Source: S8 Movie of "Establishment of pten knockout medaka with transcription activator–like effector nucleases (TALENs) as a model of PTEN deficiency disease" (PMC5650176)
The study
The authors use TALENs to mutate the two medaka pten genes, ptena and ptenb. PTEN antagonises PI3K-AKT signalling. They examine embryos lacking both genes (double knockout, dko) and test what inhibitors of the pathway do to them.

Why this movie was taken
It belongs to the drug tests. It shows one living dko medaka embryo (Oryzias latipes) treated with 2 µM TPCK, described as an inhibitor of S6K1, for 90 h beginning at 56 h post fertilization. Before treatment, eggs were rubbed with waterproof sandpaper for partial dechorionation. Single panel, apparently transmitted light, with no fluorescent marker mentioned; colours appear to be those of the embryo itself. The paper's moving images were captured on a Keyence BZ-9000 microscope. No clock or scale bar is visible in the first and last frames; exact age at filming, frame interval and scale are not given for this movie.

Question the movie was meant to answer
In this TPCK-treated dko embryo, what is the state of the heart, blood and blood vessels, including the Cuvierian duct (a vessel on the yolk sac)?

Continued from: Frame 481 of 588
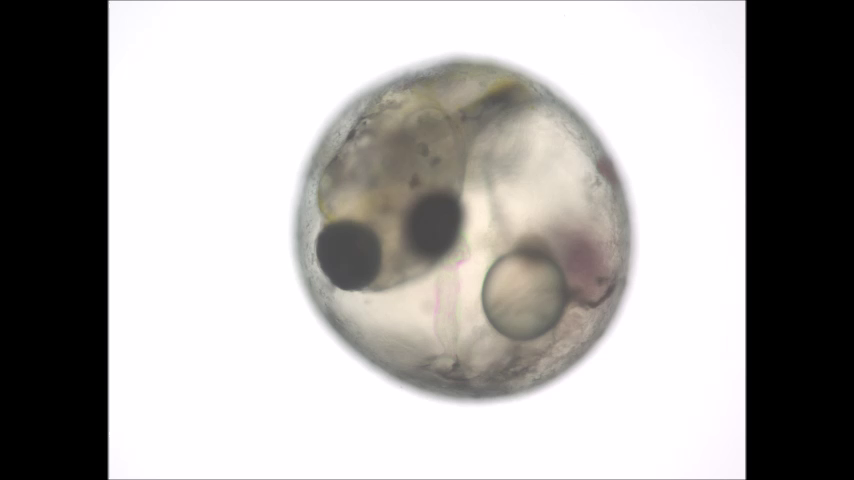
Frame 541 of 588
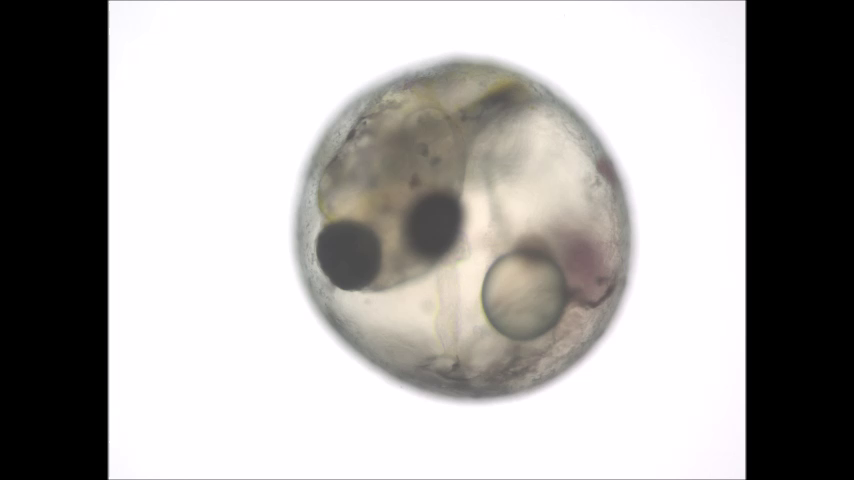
The heart tube runs through much of its sampled beat in this interval. At about frame 491 the wall facing away from the oil droplet draws inward on the head side and bulges just above the yolk margin in the first colour exposure. By about frame 516 that bulge has given way to a taper. Meanwhile the outward wall position appears in the second exposure, on the head side from about frame 508 and at the yolk end by about frame 532. The head and eyes stay put.

The same succession ran between frames 176 and 241 and between frames 346 and 403. The heart therefore repeats one stereotyped movement, with head-side cardiomyocytes probably shortening while the venous end is full. Because each picture probably samples a different beat, this is a composite of many beats rather than a single slow one.

Both blood pools stay in place, no red cells enter the straight tube and no flow reveals a Cuvierian duct, so even this repeated movement drives no visible blood.

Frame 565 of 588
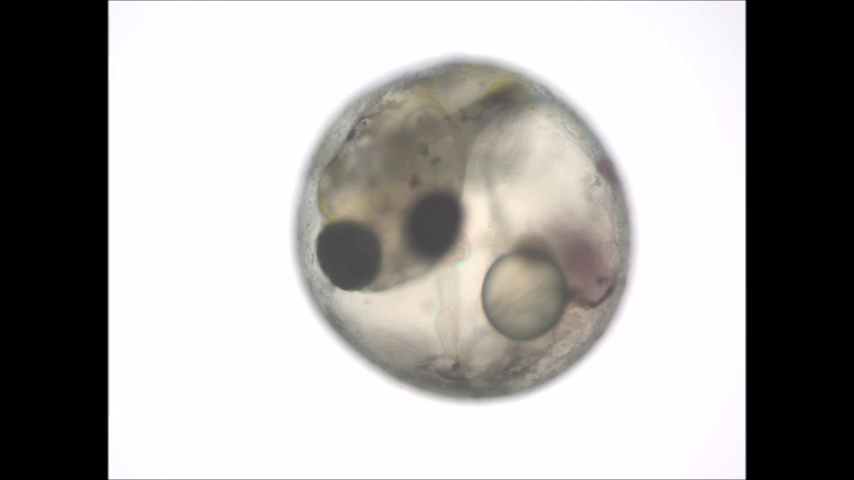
The heart tube keeps beating while its overall outline looks almost fixed. At about frame 556 the wall facing away from the oil droplet returns from its outward position in the second colour exposure, at both the head side and the yolk end, as it did around frames 95, 265 and 410. The changing fringe at the wall and the head fold records that movement, while the head itself shows none.

The heart is therefore not resting between beats. The repeat of this step after about 146 frames again fits a steady rhythm sampled about once per beat.

Both blood pools keep their shape, no red cells enter the straight tube, and no stream across the yolk reveals a Cuvierian duct. Visible circulation therefore remains absent under TPCK, even though the heart contracts.

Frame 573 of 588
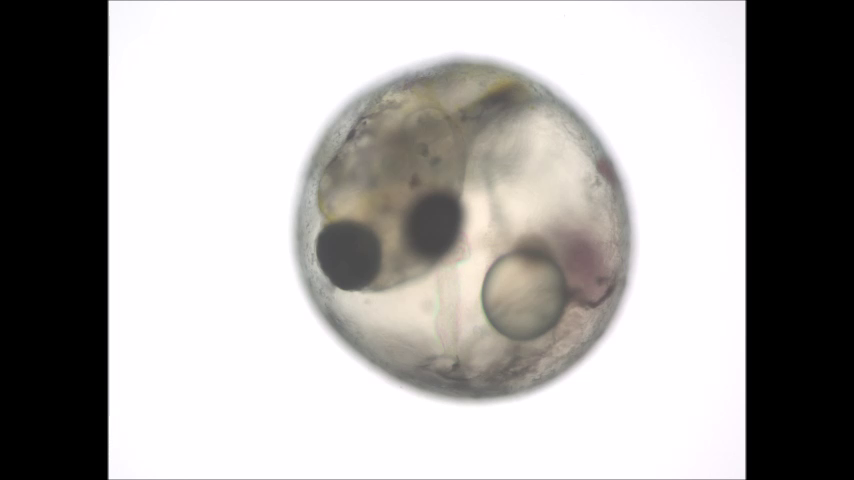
The heart tube goes on beating. In the new picture at about frame 572 the wall facing away from the oil droplet moves outward in the third colour exposure, so it curves out more distinctly partway down. The same step followed around frames 111, 257 and 427, each time after the second exposure had returned. The stronger fringe along the wall is this movement, and it is absent from the head and eyes. It is one phase of an ongoing rhythm, so it does not mark the start of a fresh beat after a rest.

The tube remains straight and stretched with no visible red cells, and both blood pools keep their shape. Blood has formed and the heart contracts, but blood is still not visibly circulating, and no flow reveals a Cuvierian duct.

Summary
In a medaka embryo, the heart normally loops into chambers and drives blood through the body, and yolk veins including the Cuvierian ducts return it. This pten-deficient, TPCK-treated embryo has built eyes, pigment cells and blood, but the parts of its circulation do not visibly work as a circuit. The presumed heart is a straight, pale tube stretched across a wide clear space, probably pericardial oedema. It beats throughout the movie. In every picture its wall is displaced between colour exposures taken one after another, while the eye's edge is not, and the wall's excursion reaches about a sixth of the tube's width. The head-side wall swings outward at about frames 6, 151, 321 and 467, followed each time by a narrower head-side segment and a full yolk end. That drift of roughly 155 frames is not the heartbeat. The file takes a new picture only about every eight frames, and the colour exposures lag by about a third of a cycle, so the heart most simply beats about once per picture and keeps a steady rhythm. The real rate cannot be given because the frame interval is unknown. Red cells stayed in two pools on the yolk; over the whole movie only a slight, slow shift appears at the edge of the larger pool and in the yolk surface beside it.

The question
The movie answers this largely. The heart is a stretched, probably unlooped tube that beats regularly but shallowly (frames 6, 30, 151, 176, 321, 346, 467 and 491). Blood has formed but is pooled beside the oil droplet and at the yolk's edge, with no red cells seen in the tube and no rapid flicker of moving cells in the pools. The wild-type vessels do flicker in this way. No flowing Cuvierian duct can be identified, although an empty or out-of-focus duct could be missed. The untreated dko heart in the paper's other movie also moves beside a red pool, so beating alone is not rescue. Another dko embryo given the same TPCK treatment is reported to have developed a duct and blood flow, so the outcome varies between embryos. With no readout of S6K1 activity, this embryo cannot show whether TPCK helped, harmed or did nothing to it.

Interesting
1. The tube's two ends reach their outward positions at different moments, as if contraction runs along it (frames 30, 176, 346 and 491). Sampling about one picture per beat can make a wave seem to run either way, so direction is unknown. Confidence is high for repeated beating and low for flow. High-speed imaging with injected tracer beads would test it.

2. Red cells remain pooled despite a regular beat. In versican-deficient medaka, an unlooped linear heart also beats without blood flow, vessels lack a continuous lumen, and blood cells stay where they formed (PMC6603046). Here too the vessels may lack an open path, or the heart may be too weak. Confidence is high for pooling and low for cause. An endothelial reporter with dye injected into the pool would show whether a path exists.

3. The heart stays straight within the clear space. Looping may have failed first, or fluid build-up may have stretched the heart; TPCK toxicity could also contribute. Confidence is moderate for the shape and low for cause. Time-lapse from before treatment, with a myocardial reporter, vehicle-treated dko and TPCK-treated wild-type embryos, would separate these.

